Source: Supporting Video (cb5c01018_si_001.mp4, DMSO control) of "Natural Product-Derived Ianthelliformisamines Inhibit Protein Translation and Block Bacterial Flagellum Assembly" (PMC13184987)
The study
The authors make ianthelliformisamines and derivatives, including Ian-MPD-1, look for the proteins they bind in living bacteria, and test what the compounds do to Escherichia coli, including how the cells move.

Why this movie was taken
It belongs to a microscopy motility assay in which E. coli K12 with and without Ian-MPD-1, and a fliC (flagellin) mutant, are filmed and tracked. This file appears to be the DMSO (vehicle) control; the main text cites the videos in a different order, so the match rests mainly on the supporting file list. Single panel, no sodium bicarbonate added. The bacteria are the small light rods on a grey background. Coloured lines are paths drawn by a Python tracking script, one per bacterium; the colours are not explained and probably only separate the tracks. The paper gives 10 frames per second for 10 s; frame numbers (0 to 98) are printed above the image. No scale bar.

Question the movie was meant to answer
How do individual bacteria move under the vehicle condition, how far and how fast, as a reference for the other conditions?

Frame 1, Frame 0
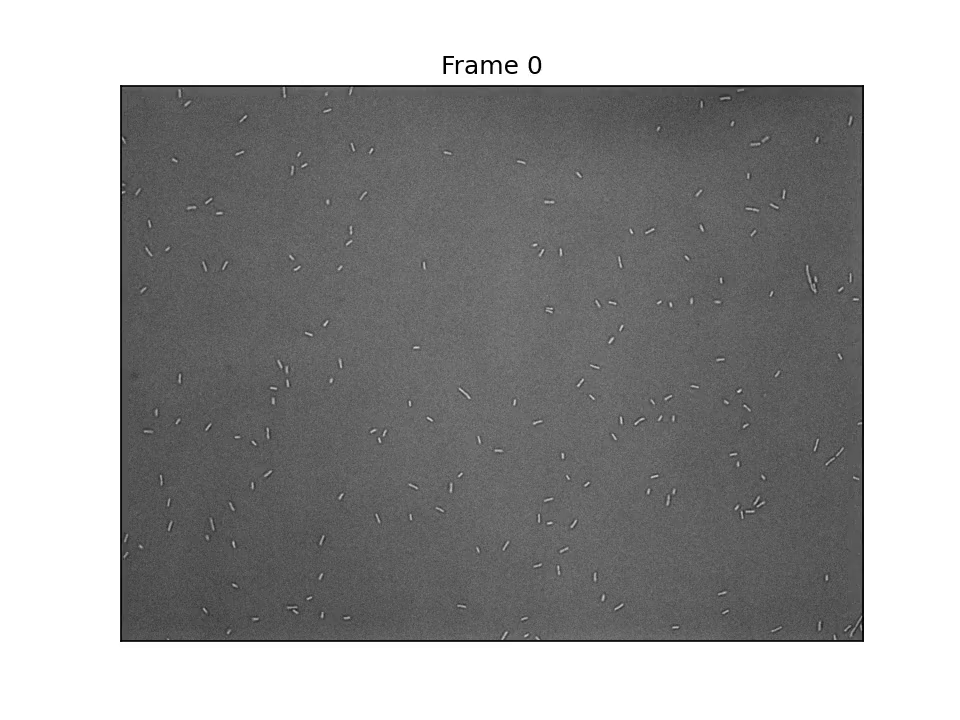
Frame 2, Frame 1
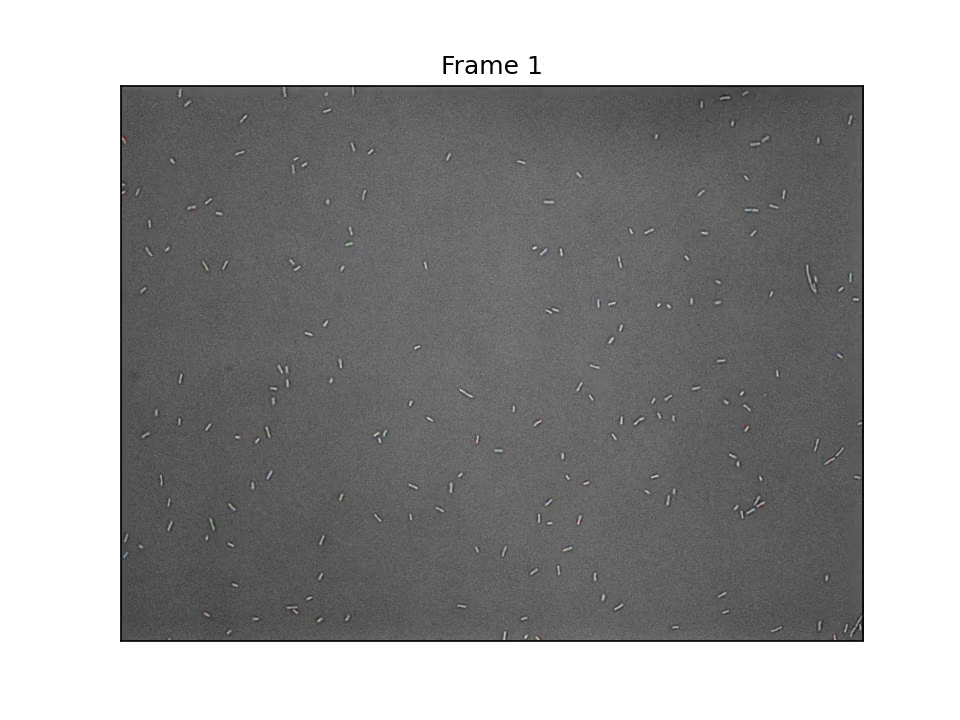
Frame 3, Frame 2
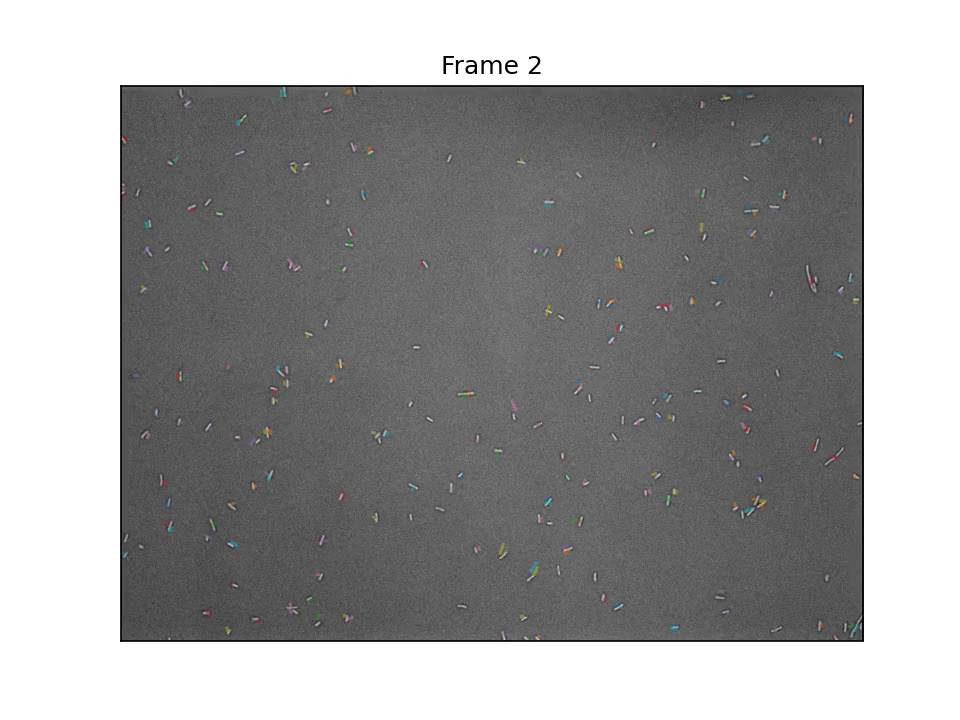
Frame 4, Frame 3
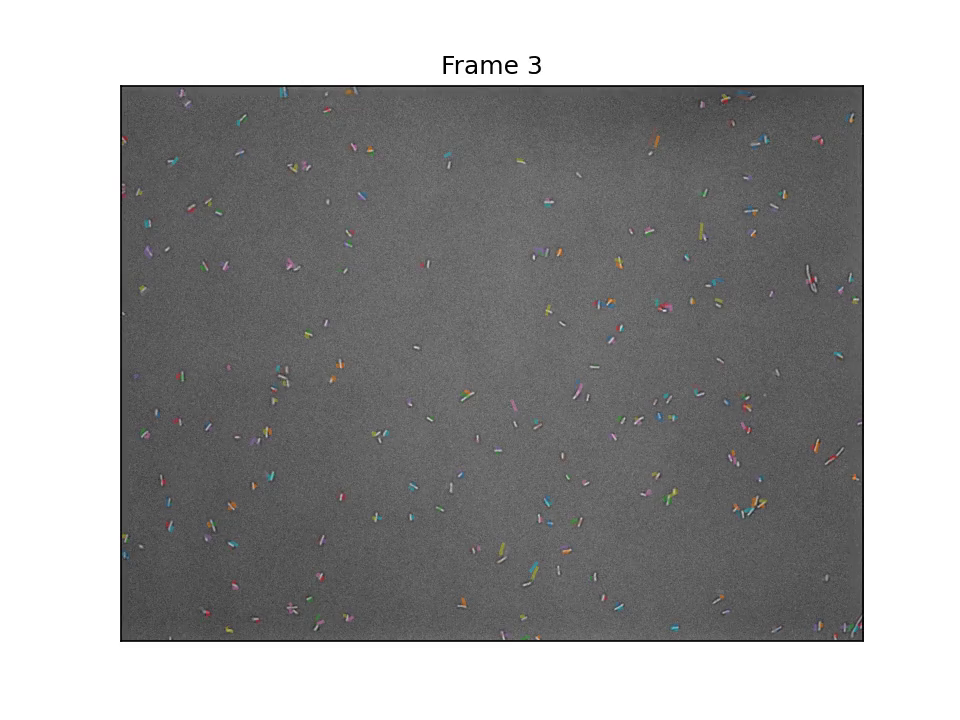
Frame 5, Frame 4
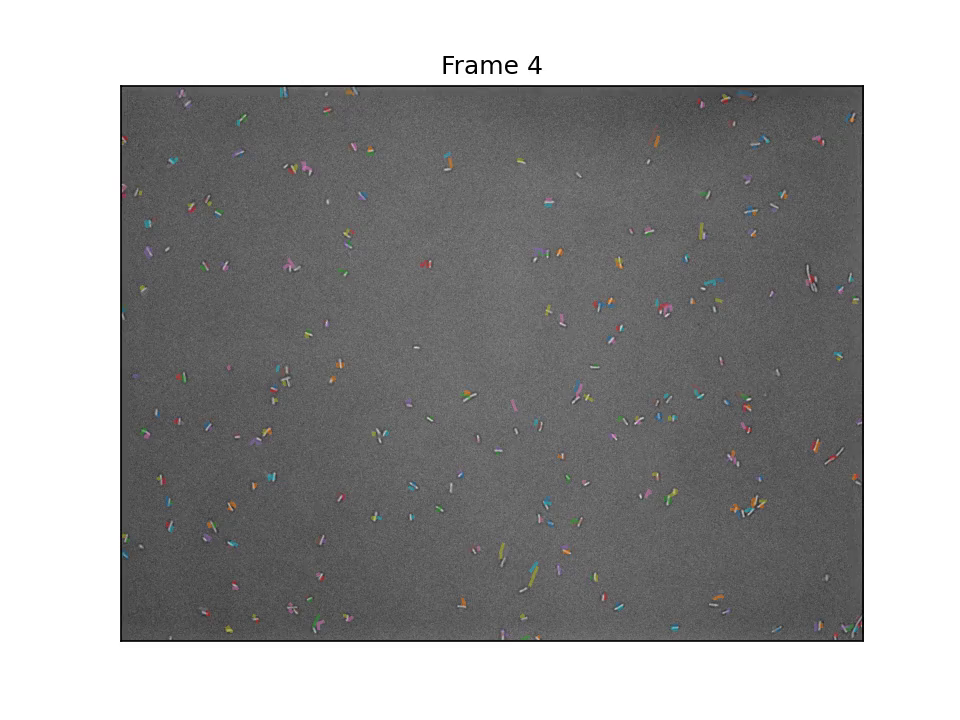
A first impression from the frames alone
Fast cells all go downstream; runners heading upstream are missing. Seen: nearly every cell that moves more than 2.5 body lengths in any interval ends nearer the lower edge (earlier counts 36 of 37, 27 of 28, 41 of 41, 37 of 37 and 12 of 12). The average traveller moves about 2.5 body lengths per second. The fastest cells move about one body length per frame. Established: a swimmer at typical E. coli run speed outpaces a drift this slow, so random headings should give many visible upstream runs. E. coli near walls in shear can even turn upstream. Inference: either very few cells are swimming at run speed, or the 'fast runners' are partly cells in a faster fluid layer, or the cells share a directional response such as aerotaxis. Slow cells lying broadside argue against taxis as the cause for all of them. This matters because the movie serves as the motile reference.

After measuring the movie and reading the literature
Flow, not choice, sends fast bacteria one way
In one movie meant to show normal swimming, loose bacteria are carried by what looks like a liquid current about as fast as they swim, so nearly every fast cell heads the same way and measured distances mix current with swimming.

Not testable here: no beads, sealed chamber or second DMSO field exist, so the cause of the current is inferred, and everything below concerns one DMSO movie.

The observation holds. Slow cells show no preferred direction, but all 48 half-second displacements above 10 um/s in frames 1-25 point to the lower edge. A link-free histogram shows the same upstream deficit, it lasts through the movie, and flipping the data flips the result. Attached cells stay still, so the stage is not moving. Upstream motion is rare rather than absent: 14 cells creep upstream at 2-5 um/s.

What moves the cells? A swimming E. coli moves along its body axis; liquid carries it whatever way it points. In the treated movie velocity follows the axis (cos2 0.75-0.93); in DMSO it does not at 4-15 um/s (0.45-0.50, chance 0.5). Sideways motion is downward in 61 of 61 testable DMSO cells and 14 of 40 treated cells, giving 6.6 um/s (CI 5.8-7.3) against about zero. Subtracting 8 um/s improves axis alignment in 45 of 57 DMSO cells and 2 of 39 treated cells. The fliC movie has only four testable cells and cannot serve as a control for this test. One DMSO cell can be watched drifting broadside. Shared taxis would not slide cells sideways.

The cells also swim. Cross-flow motion persists for most of a second, unlike fliC, at an own speed near 5 um/s. This answers the reader's paradox: here swimming is about as slow as the current. Flow plus the measured cross-flow spread predicts 1.5-3.7% upstream among fast displacements; 0-2% are seen. The full distribution does not fit a uniform flow (KS p=4e-6). Own headings lean upstream in 44 of 61 cells, but the treated movie gives 25 of 40 and simulated anchored cells 91%, so turning into flow is not established.

Why it matters: the paper's readouts are scalar, with no drift correction mentioned. My DMSO/treated ratios on frames 1-40 are 3.6 (CI 2.6-4.9) along the flow and 2.3 (1.7-3.0) across it, where this current does not act; intervals overlap. The motility drop survives: 47 of 282 DMSO and 29 of 469 treated tracks move over 2 um/s across the flow. Replicate means are untested.

Swimming on top of flow, and subtracting it, are established (PMC5082759). The paper plots these tracks without comment on direction. This is a new case of a known confound.

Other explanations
1. Passive cells in a fast layer, hardly any swimming: 0.07. For: no alignment at 4-15 um/s. Against: cross-flow persistence; 45 of 57 cells regain alignment. Faster layers may explain part of the fast tail.
2. Aerotaxis or another shared taxis as main cause: 0.02. Against: all 61 testable cells slide downward relative to their own axis; one is visible broadside.
3. Linking failures: 0.02. For: script links at most 20 camera px per frame. Against: link-free histogram and wider search.
4. Stage drift: 0.01. Against: attached cells do not move.
5. Added upstream turning (rheotaxis): 0.15, lowered. For: own heading upstream in 44 of 61 cells, p=0.0007; randomly rotated axes give 49% (38-62%). Against: the no-flow treated movie gives 25 of 40 (62%) with the same estimator, and a simulated stick-slip cell with no swimming that weathervanes while anchored gives 91% (82-97%). Stick-slip without weathervaning gives 50%, so it alone is not enough.

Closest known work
Nearest: PMC5082759 (opened, passages). E. coli near a wall in imposed flow; raw tracks are advection lines with swimming as fluctuations, and local flow is subtracted to get swimming velocity. Same: advection plus swimming, same remedy. New here only: the flow is apparently accidental, sits in one condition of a published compound assay, and is recovered from body axes without tracer particles.
PMC6668461 (opened, passages): surface rheotaxis, simulated upstream turning above about 1.5 per s shear, downstream transport at higher shear. Differs: controlled shear.
PMC13742569 (abstract only available): more flagella reduce downstream transport and raise the upstream fraction. Differs: controlled flow.
PMC7191716 (opened, passages): motility tracker listing preferred travel direction; no flow subtraction in passages returned.

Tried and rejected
Stage drift, linking loss and tracker up/down bias. First detector lost painted cells and missed the dark cells of the other movies, replaced. Pure passive transport. Uniform flow plus isotropic swimming: fits the upstream deficit, fails the full distribution. Position dependence of drift: none (rank correlations -0.05, -0.02). Rheotaxis: not separable from anchoring. fliC as an axis-test control: too few mobile cells (28 pooled, 4 per-cell), unaligned and uncorrelated, probably link errors. Searches found no listed paper warning of this artefact in compound assays, a weak negative.

